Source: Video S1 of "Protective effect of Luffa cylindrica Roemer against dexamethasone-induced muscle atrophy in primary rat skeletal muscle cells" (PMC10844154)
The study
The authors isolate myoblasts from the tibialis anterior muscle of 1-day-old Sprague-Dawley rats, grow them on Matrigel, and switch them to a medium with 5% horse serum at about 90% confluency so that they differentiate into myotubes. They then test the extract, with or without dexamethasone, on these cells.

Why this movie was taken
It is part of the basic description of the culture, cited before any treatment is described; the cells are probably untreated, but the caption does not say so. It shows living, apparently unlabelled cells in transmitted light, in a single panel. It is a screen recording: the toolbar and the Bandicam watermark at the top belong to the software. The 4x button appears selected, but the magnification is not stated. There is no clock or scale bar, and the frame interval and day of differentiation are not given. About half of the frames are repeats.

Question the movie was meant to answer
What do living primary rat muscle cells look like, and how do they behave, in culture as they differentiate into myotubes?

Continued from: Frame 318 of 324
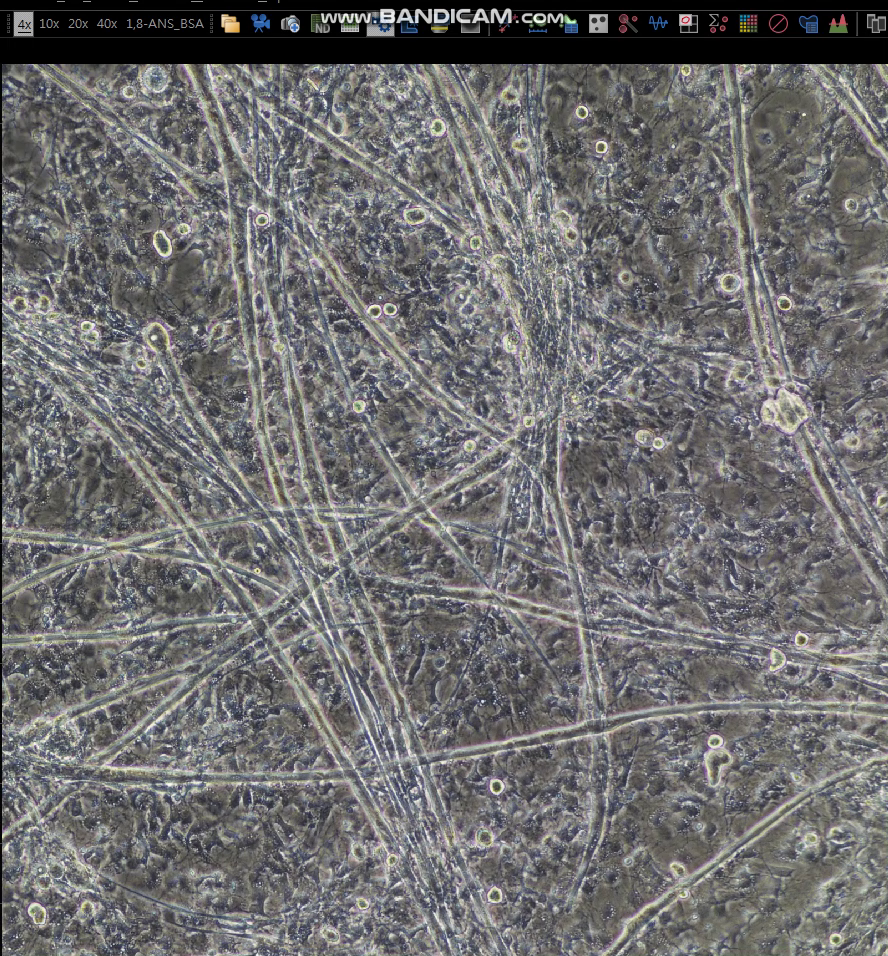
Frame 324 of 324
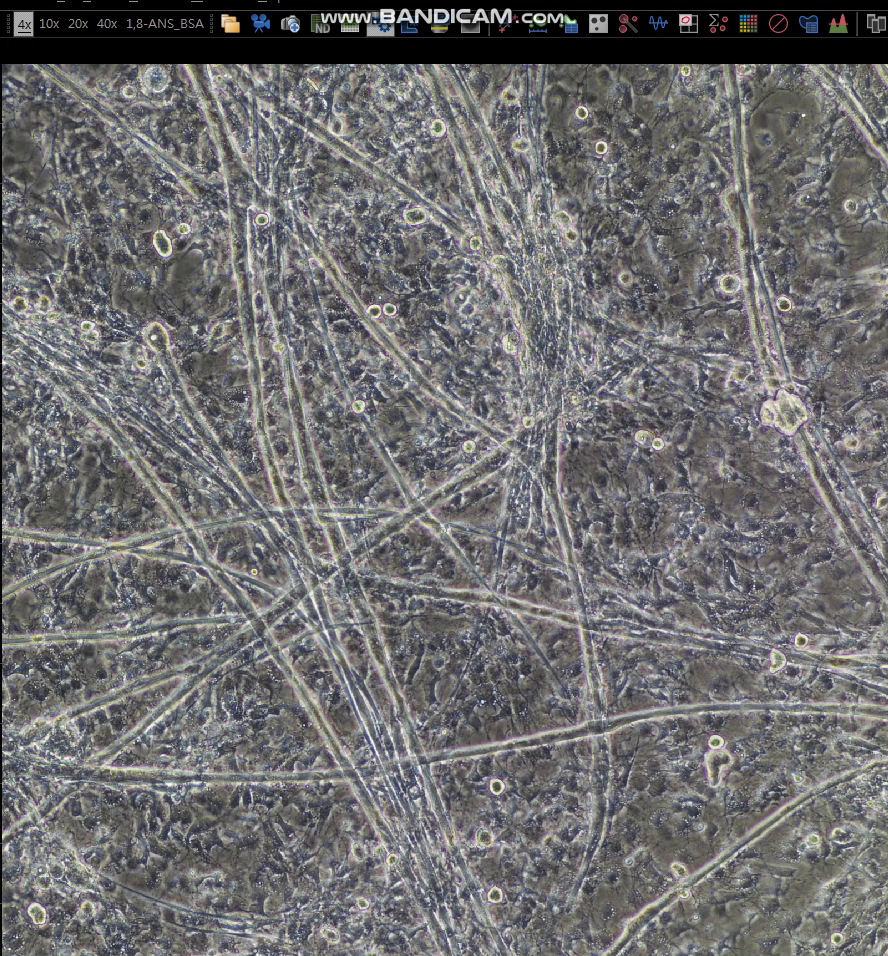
The lower-right tissue releases and is then strained outward again, so the movie ends with this region under pull. Round cells beside the nearly horizontal tubes and the irregular pair below them slip inward, and cells nearest the field's edge give one more brief outward tug on the way, around frame 321. All then settle close to their usual resting place, and in the last frame jump back outward. Round cells nearer the bottom centre follow only a short way, which argues against drift. Probably tubes beyond the field relaxed almost fully and then fired again. The upper central bundle, the thick tube and the fan show no clear twitch, so this strain again occurs without the bundle.

Over the whole movie, the myotubes shorten abruptly, relax more slowly and return to the same positions, at different times in different places, and cells around them are tugged passively. That indicates working contractile machinery, with activity arising in separate tubes or groups. The recording does not identify the trigger, and without a known frame interval it gives no rate.

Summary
These neonatal rat myoblasts had already fused into long myotubes, lying over a carpet of unfused cells, when the movie began. The myotubes shorten and relax repeatedly, each group largely on its own schedule. The movie opens with several groups relaxing. The upper central bundle then pulls its crossing up and releases it eight times, near frames 38, 78, 131, 169, 192, 236, 267 and 296. The left-hand fan rests inward and is pulled briefly outward near frames 47, 90, 133, 178, 192, 216 and 275. The thick tube with the swelling twitches four times, near frames 14, 54, 90 and 140, then stays quiet for the second half. The nearly horizontal bundle draws its inner end along its axis near frames 44, 113 and 284, and an oblique tube pulls the upper crossing along another axis near frames 247 and 275. Tubes on the left-hand side tug the central crossing about a dozen times. The lower-right tissue is strained about as often, probably by tubes beyond the field, and is still under pull at frame 324. In muscle generally, depolarization releases sarcoplasmic calcium, myosin pulls on actin, and calcium reuptake with elastic recoil restores length. Here only the movement is visible. Cells of the carpet are mostly carried passively.

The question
The movie answers it partly. It clearly shows what a differentiated culture looks like: long myotubes, single and bundled, crossing at many angles above flat cells that are probably myoblasts and fibroblasts (frame 1). It also shows that myotubes contract reversibly, best in the thick tube (frames 54–60 and 90–98), the upper bundle (frames 38–44 and 236–241) and the horizontal bundle, whose two ends approach each other (frame 113). Local movement beside still tissue argues against stage drift. The movie does not show differentiation happening: no alignment, fusion or tube growth is visible, and without staining the nuclei, sarcomeres and cell types cannot be confirmed. With no clock or known frame interval, and about half the frames repeated in uneven runs, it gives no twitch rate or duration.

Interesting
First, separate tubes seem to be activated independently. The upper bundle and lower-right tissue start together near frames 169 and 236, but that is about as often as chance predicts for two such active regions. The fan and the left-hand tubes coincide somewhat more often, which may only reflect their closeness. In another study, newborn rat myotubes often fired in concert, suggesting electrical coupling, while earlier recordings it cites found independence (PMC5095645). I am fairly confident of the separate timing, not of the absence of weak links. Calcium imaging with tetrodotoxin, gap-junction blockers or cutting of one tube would test it.

Second, the thick tube changes from a broad, two-edged body to a narrow, bright-cored band when it twitches (frames 14, 54, 90 and 141). It may lift off the carpet because it is anchored mainly at its ends. I am moderately confident; a fast z-stack with a membrane dye would separate lifting from bulging. Why it falls silent while its neighbours continue is unknown.

Third, twitching tubes repeatedly tug the neighbouring carpet cells, which could influence their differentiation. The tugging is visible; the effect is speculative. Traction-force imaging and YAP or myogenin staining, with and without a myosin inhibitor, would test it.

